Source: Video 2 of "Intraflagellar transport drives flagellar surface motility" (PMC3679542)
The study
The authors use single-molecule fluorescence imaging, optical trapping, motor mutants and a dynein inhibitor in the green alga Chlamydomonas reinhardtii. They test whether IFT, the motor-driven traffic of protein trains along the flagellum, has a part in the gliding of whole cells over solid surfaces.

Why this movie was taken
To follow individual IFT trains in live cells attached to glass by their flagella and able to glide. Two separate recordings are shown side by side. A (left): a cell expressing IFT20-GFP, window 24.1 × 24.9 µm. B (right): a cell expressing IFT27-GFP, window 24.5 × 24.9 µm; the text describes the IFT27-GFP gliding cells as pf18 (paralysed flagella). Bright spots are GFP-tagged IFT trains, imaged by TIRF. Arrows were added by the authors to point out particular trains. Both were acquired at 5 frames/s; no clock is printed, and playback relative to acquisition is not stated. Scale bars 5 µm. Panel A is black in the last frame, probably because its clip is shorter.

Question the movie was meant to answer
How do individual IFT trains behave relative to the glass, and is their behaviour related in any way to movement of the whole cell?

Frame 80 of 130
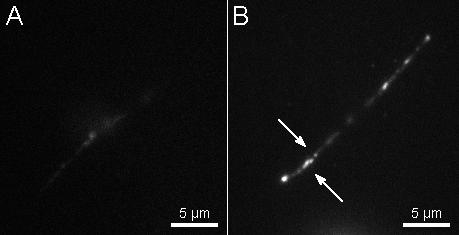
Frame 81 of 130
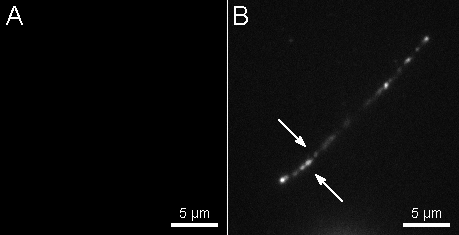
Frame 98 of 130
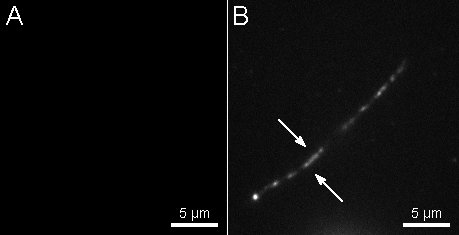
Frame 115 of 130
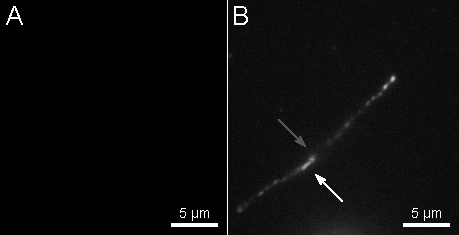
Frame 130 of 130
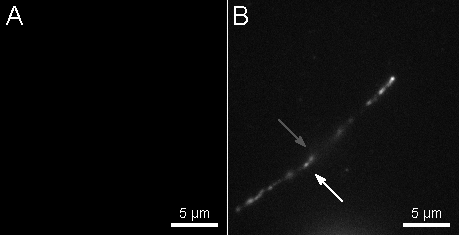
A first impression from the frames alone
The gliding axoneme bends at the place where trains are held on the glass, as if threaded through a pivot. Seen: the leading tip leaves the original flagellar line at a shallower angle, while the trailing tip follows the old line. From about frame 93 the segment ahead of the held trains lies roughly 10-15 degrees (by eye) off the part behind. The bend stays near the arrowed spot while several µm of axoneme pass it, so it is nearly fixed on the glass but moves along the axoneme toward the base. The notes mention only a slight tip bend. Inference: the held material is a real mechanical anchor that can set a pivot, and perhaps heading, in a cell whose flagella are probably paralysed (pf18). By the end the bend also lies close to the base, where the two flagella may simply meet at an angle.

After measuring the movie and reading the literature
Flagellum slides through a bend fixed on glass
In one gliding algal cell, the leading flagellum slid through a bend that stayed put on the glass, next to stalled transport particles but equally next to where its tip had rested before the glide, so whether the particles cause the bend is untested.

A Chlamydomonas cell glides when transport trains in its leading flagellum become stuck to the glass and dynein pulls the axoneme past them. Do stuck trains also act as a pivot that bends the flagellum? The bend is real; the pivot claim cannot be decided here, and the tests that could be run do not favour it.

In panel B, one glide of one cell, I traced the flagellum in every frame and fitted two arms. The front arm lies 14.3 ± 1.7 degrees off the rear. In all 39 frames from frame 92 the hinge stays at one place on the glass (SD 0.13 µm), while its distance from the tip grows to 8.9 µm. Earlier fits scatter too much to say. The bend is not fixed to the axoneme, and it is at least about 2.7 µm from the cell-body gap.

The hinge lies at the front edge of the held-train band, but also 0.2 µm from where the tip had rested. It does not follow the band's slow drift (r = 0.33). The front arm shifted by about 8 degrees after its first turn; I first placed that pivot inside the held band, but it moves from L = 3 to 25 with the fit window, so it proves nothing.

Across five pivot or bend places in three cells, two are within 1 µm of held material, one is borderline and two have none. In panel B about 27-35% of the flagellum is that close by chance. The same leading flagellum later swung about a point 5 µm from any held train, and Video 5's bend spreads, with no long-lived held band seen. Panel A's tip flicks about beyond a stationary patch, but that strain is not stated to be paralysed, so beating could do it.

The simplest account is that an attached flagellum slides along the path its tip laid down. The glass was treated with poly-L-lysine to hold flagella, and paused trains are normally densest near the tip (Figure 5C), so train and bend would coincide by default. Gliding microtubules behave alike: the free tip fluctuates and is frozen on binding.

The paper's kymographs plot distance along the flagellum only and so hide bends; Figure 4 uses a shared fixed point only for alignment. I found no report of the bend. What remains new is one measured example. Cause, clamping and steering are untested; deciding them needs many glides in which held trains and the first tip turn are more than 1 µm apart, on uncoated glass, with a contact marker.

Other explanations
1. Train clamp (reader's idea), about 25%. For: hinge at the tip-side edge of the held band; low lateral scatter at held clusters; panel A. Against: two of five places have no held band; hinge does not track the band's drift (r = 0.33); swing pivot depends on fit window; low scatter may arise because moving trains on different doublets broaden the centroid.
2. Path frozen where the tip first turned, trains incidental, about 65% (with general adhesion, poly-L-lysine included). For: hinge 0.2 µm from resting tip; single track; coated glass; paused trains are commonly most abundant near the tip (Figure 5C), so coincidence is expected. Against: the front arm shifted about 8 deg after first turning, so it was not frozen at once.
3. Junction of the two flagella at the base, under 5%: hinge is about 2.7 µm or more from the gap.
4. Intrinsic axonemal bend, under 5%: the bend moves along the axoneme.
5. Drift, splice or arrow artefact, under 2%.
For panel A a further rival is active beating: the strain is IFT20-GFP in ΔIFT20, not stated to be paralysed.

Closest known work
PMC8866476 (opened, passages) is nearest in mechanism: gliding microtubules follow their leading tip; the free tip fluctuates and is frozen when a motor binds. Same geometry; differs as simulation and theory on single filaments.
PMC3679542 (opened, passages) is the source: held trains as tethers and a shared fixed point; no bend measured.
PMC12021028 (opened, passages): gliding and adhesion persist without FMG1; no bend in passages read.
PMC7759384 (opened, passages): adhesion force falls in glycosylation mutants while gliding persists; no bend in passages read.
Left as new: one measured example of a whole flagellum sliding through a glass-fixed bend. From memory only: pivoting about single kinesins.

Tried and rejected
Swing pivot inside the held band: reported from a check (L 7.5-11.5), withdrawn because a check gives 3, 7 or 25 by fit window. Hinge before frame 92: too noisy. Held train at every pivot: failed. Lateral scatter as proof of clamping: inconclusive. Panel A SD near L 150-165 is disturbed by the arrow and unused. Video 5 bend (ridge at L = 110 moves from +7.3 to -1.6 px) spreads and does not stay fixed. Frame-by-frame search for the cell-body gap was noisy; the 60-frame median was used.

